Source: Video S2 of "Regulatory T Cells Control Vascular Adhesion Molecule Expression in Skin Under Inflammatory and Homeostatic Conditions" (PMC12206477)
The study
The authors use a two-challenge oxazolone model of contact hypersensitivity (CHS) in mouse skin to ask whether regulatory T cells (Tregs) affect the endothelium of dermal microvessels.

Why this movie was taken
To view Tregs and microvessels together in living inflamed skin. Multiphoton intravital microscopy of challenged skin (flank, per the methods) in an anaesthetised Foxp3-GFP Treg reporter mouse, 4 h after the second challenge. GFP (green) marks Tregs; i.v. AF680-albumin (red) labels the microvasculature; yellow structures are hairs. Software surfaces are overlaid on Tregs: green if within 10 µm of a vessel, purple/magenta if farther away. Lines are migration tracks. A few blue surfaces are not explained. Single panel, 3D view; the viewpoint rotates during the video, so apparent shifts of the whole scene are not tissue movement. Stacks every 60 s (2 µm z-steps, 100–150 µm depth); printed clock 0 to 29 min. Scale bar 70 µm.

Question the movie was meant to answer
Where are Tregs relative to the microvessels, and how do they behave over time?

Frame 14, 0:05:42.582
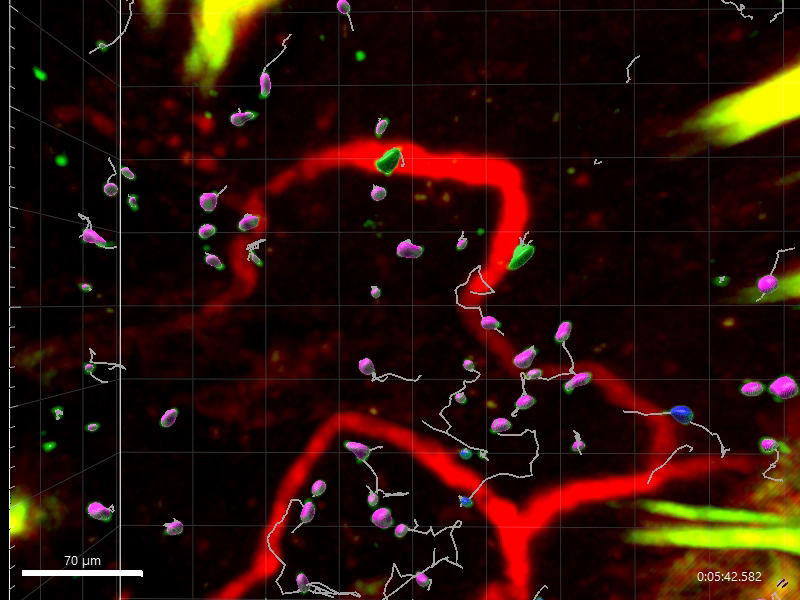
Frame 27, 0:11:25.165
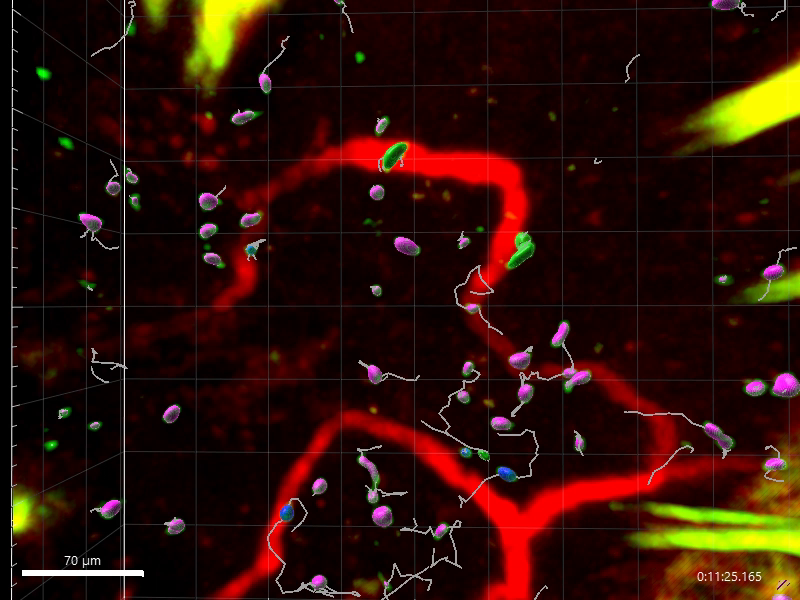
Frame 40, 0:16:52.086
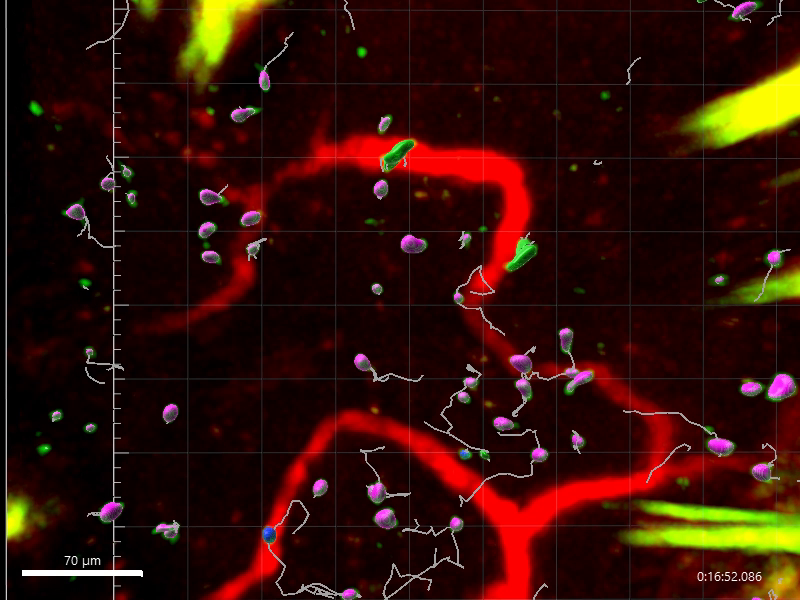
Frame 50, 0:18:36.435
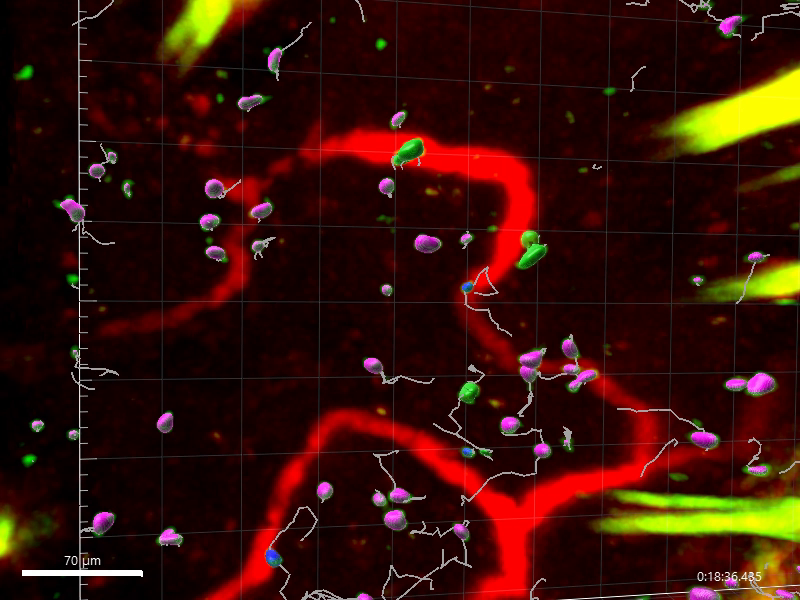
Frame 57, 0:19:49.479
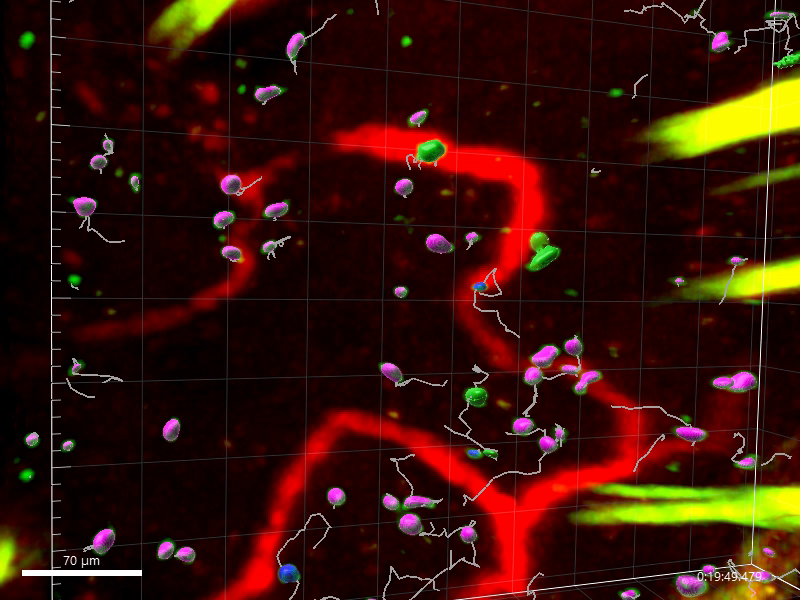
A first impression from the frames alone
A Treg meeting site exchanges partners one after another. Seen: a small Treg leaves the left pair and reaches a neighbour on the right by ~9–11 min. A lower Treg then moves up to touch the remaining left cell at ~17 min and has withdrawn downward by ~21 min. The left cell meanwhile shifts right to abut the upper cell. The notes report some of these steps separately, but not as serial turnover at one site. Inference: the site attracts repeated Treg visits, perhaps through an unlabelled antigen-presenting cell, stromal cell or chemokine source beside the vessel. Chance crowding could do the same.

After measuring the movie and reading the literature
Treg "meeting site" includes overlaps in depth
Immune cells near a skin vessel seem to swap partners, but of the three apparent touches whose depth could be measured, one is clearly a line-of-sight overlap, one probably is, and one may be real, so a special meeting place is not shown.

First, the limits. The claim needs contact in 3D, more encounters than chance, an independent field and a labelled partner cell. Contact could be tested for 3 of 4 apparent pairs. The chance test was weak and showed no excess. The last two cannot be done with these movies.

The movie shows Tregs crawling around dermal vessels 4 h after a second oxazolone challenge. The first reader saw partners exchanged at one spot. I call the cells A (upper left), B (small, leaving A), C (lower), D (right) and E (upper right).

The flat choreography is real. B leaves A and overlaps D from frames 22-24; C climbs to A near 17 min and drops back by about 21 min; A and E then meet in the image. Raw GFP in Video S1, the same sequence, agrees.

The rotating view supplies depth. A camera fitted to static points puts B 22-33 um deeper than D in all five stacks measured. Raw GFP and 14 refits agree. Without any model, D slides while B stays nearly still inside each held stack. That apparent contact is an overlap. C and A are 17-21 um apart, mostly in depth, or 16 um in raw GFP; contact is unlikely but less firmly excluded, since one poorer method gave 12.8 um. A and E are undecided: about 15 um once overlapping, 21 um a stack earlier.

Some encounters may be genuine. A and B share a surface at frame 1. E fuses with B from frame 74, and with D at frames 83-86. Yet E and B measured 23-36 um apart at stack 64, so either E moved fast or depths are rough; scatter reaches about 9 um. Across the field 13 of 31 projected pairs were also close in 3D, so overlap is not the general rule. Pair counts were inside the null range in all five stacks. Before the rotation the site gave 2 encounters among 8 full tracks against 2.3 expected, though tracking loses overlapping cells.

Seen, then: moving Tregs, one clear overlap, one probable overlap, and some possible contacts at differing depths. A hidden antigen-presenting or stromal cell is untested. I claim nothing beyond these five cells.

The paper reports vessel proximity, duration and speed; I found nothing on Treg-Treg contact. The nearest opened study already describes dynamic clusters that Tregs enter and leave in this model. Treg contacts with labelled APCs are known in grafts and tumours.

Conclusion: a serial meeting site is not supported; ordinary motility seen in projection explains it better.

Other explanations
1. Hidden antigen-presenting cell, stromal cell or chemokine source drawing serial visits. For: several Tregs stay within about 40 um; E joins B and then D. Against: the visits are not at one 3D point (A about -20, C -6, B +4, D -20 um). Untested: no APC or stromal label. About 8%.

2. Genuine serial Treg-Treg contact bridged by long cell bodies or depth blur. For: C-A gap is only 16-21 um (12.8 um by one method), A-E about 15 um, scatter up to 9 um, later merges. Against: B-D gap of 22 um or more. About 13%.

3. Viewpoint rotation alone. Against: B's transfer precedes the main rotation; position jumps coincide with new stacks; A moves about 9 um in fitted coordinates. About 1%.

4. Track-linking error (B and C tracks adjoin). Against: separate bodies in the raw frames viewed. About 3%.

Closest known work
Nearest opened: PMC8143438 (passages read). Same oxazolone, Foxp3-GFP, flank multiphoton model; clusters around hair follicles are "highly dynamic with Tregs migrating into, within and out". Differs: perifollicular, 24-72 h, no partner-by-partner analysis in the passages read. What is left as new: only an unreplicated local sequence beside one vessel, with contacts mostly unproven.

PMC9462475 (passages read): Tregs prefer CD11c+ APCs also contacted by effector T cells, in islet grafts; APCs labelled.

PMC12882814 (passages read): Tregs contact perivascular CCR7+ DCs in tumours; DCs labelled.

PMC12336041, PMC8515907: abstract openings only, not opened; CD4+ T cells with macrophages, and leukocyte clusters, in CHS.

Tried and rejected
- Opposite rotation sign: rejected (cost 4506 vs 763).
- Stack 70-73 depths: too little rotation left (sd up to 11 um).
- Gaussian centroids for overlapping cells: C-A 20.0 um at stack 41 but 12.8 um at stack 47; B's and D's intensities mixed.
- Refit C-A values at stack 59 (59-74 um): discarded, since A's mask absorbed E (E was not seeded there). B-D at that stack is unaffected.
- Track null, whole field: 4 encounters vs 8.9 expected; not used as evidence of avoidance because overlaps break tracks.
- Green colour as vessel distance: several local flips coincide with merging and splitting, so not used.
- Not possible: depth of A and B at frame 1; independent field; APC label; 3D track simulation.

